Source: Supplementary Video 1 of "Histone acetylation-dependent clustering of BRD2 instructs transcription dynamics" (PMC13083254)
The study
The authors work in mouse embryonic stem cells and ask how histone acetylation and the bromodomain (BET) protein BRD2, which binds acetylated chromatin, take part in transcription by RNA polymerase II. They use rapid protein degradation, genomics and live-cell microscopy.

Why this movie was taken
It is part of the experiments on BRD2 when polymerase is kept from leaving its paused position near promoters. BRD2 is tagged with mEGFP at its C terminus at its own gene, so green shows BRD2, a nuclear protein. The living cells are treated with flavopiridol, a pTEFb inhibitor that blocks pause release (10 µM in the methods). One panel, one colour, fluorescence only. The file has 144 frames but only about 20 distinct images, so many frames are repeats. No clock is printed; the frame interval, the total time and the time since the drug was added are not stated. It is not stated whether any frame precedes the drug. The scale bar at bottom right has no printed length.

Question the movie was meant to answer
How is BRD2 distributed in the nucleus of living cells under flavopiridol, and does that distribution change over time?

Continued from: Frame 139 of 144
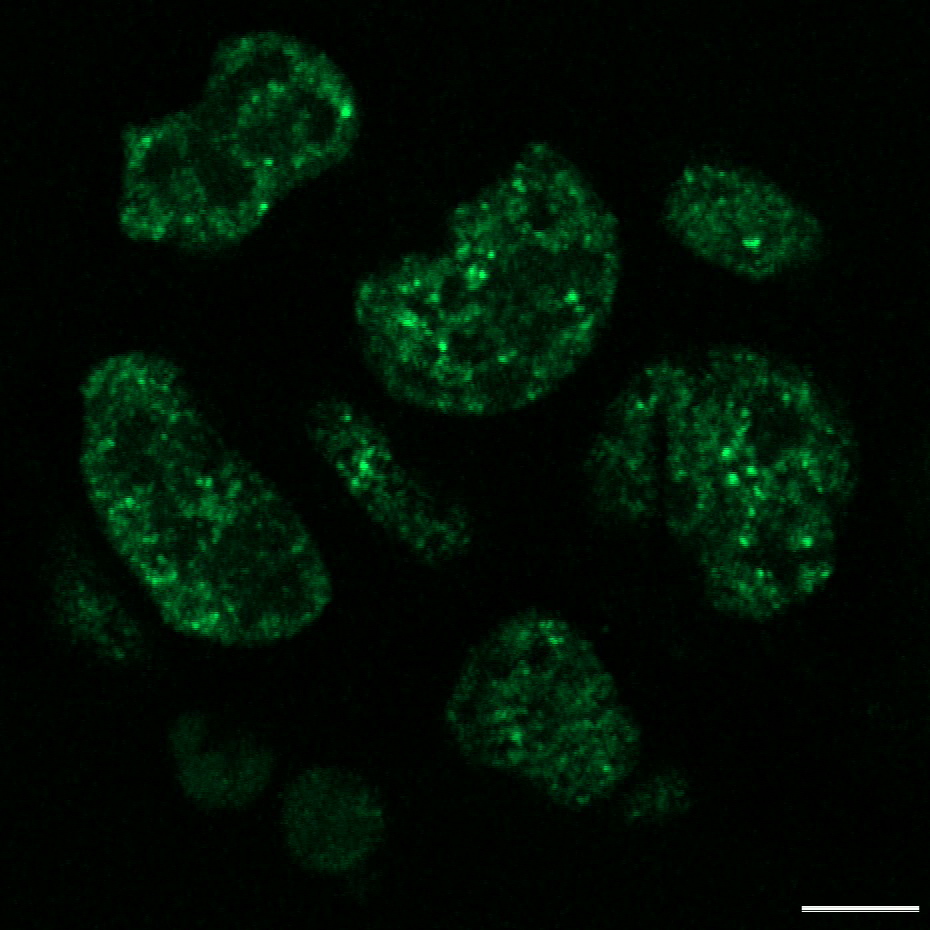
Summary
BRD2 binds acetylated histones through its bromodomains and exchanges between chromatin and a diffusing pool. Flavopiridol blocks pTEFb, which normally releases paused polymerase. Throughout the movie (no clock, so times are frame numbers), BRD2 stays nuclear, with foci over a granular background and lower levels in rounded areas that are probably nucleoli.

At frame 1, many foci stand out, especially in the oval nucleus. They remain at frame 31, are rearranged but still separate at frame 67, and share several nuclei with broader patches and clear BRD2-poor areas at frame 109. By frame 139, BRD2-poor areas are prominent in the bilobed and oval nuclei, while the right-hand nucleus again has discrete foci. Patches and foci alternated in between.

Two slower changes underlie these swings. Mean BRD2 signal falls by about a fifth in all five large nuclei, most simply through photobleaching. Relative to that falling mean, BRD2 becomes more unevenly spread in four of the five.

Meanwhile the oval nucleus indents from frame 61, the right-hand nucleus shows a cleft, and other nuclei enter or leave the section. Much of the short-term rearrangement is therefore probably focus and nuclear deformation. Some foci seem to persist or return at the same places, probably chromatin-anchored sites.

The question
The movie answers partly. Under flavopiridol, BRD2 is unevenly distributed inside the nucleus, in foci on a finer background and sparse in probable nucleoli; frames 1, 31, 67, 109 and 139 all show this. Blocking pause release therefore does not visibly abolish the foci or expel BRD2 during this recording. This fits earlier work in mouse embryonic stem cells, where BRD2-dependent mixing of active chromatin after cohesin loss did not require transcription (PMC9099420).

The distribution does change, modestly. Between the first and last four distinct images, BRD2-poor space grows from about 5% to 15% of the bilobed nucleus, 9% to 13% of the oval one, 12% to 19% of the elongated one and 9% to 17% of the right-hand one; the lower nucleus changes little (13% to 16%). Single sections cannot fully separate this from changing depth. Without an untreated control or drug timing, the movie cannot show whether flavopiridol created, strengthened or weakened the foci.

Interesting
BRD2's growing contrast in four of five large nuclei could mean that active chromatin gathers and BRD2-poor spaces widen when elongation stops. Confidence is moderate that the contrast rises and low that the drug causes it. In RPE1 cells, 10 µM flavopiridol disperses nucleoli within 2–3 hours (PMC10723795), yet the large rounded BRD2-poor area in the elongated nucleus is still recognisable at frame 139; it may be early, resistant or not a nucleolus. Three-dimensional imaging with nucleolar and DNA markers, with and without flavopiridol, would test this.

The oval nucleus is indented from frame 61 to 139, with BRD2 foci near the indentation from about frame 91. The deformation or rotation is clear; a link between indentation and BRD2 is speculative. Cytoskeletal pressure could cause it. Lamin and actin imaging, actomyosin inhibition and comparison with vehicle-treated cells would separate drug effects from ordinary motility.

The rounded lower-left bodies stay dim and nearly uniform inside, apart from small bright edge patches early, despite changing position and shape (frames 31, 109, 139). They could be dying cells whose BRD2 has left chromatin, or autofluorescent debris. I am fairly confident they differ from neighbouring nuclei, but not why. Viability dyes, a DNA stain, untagged controls and FRAP would distinguish these.

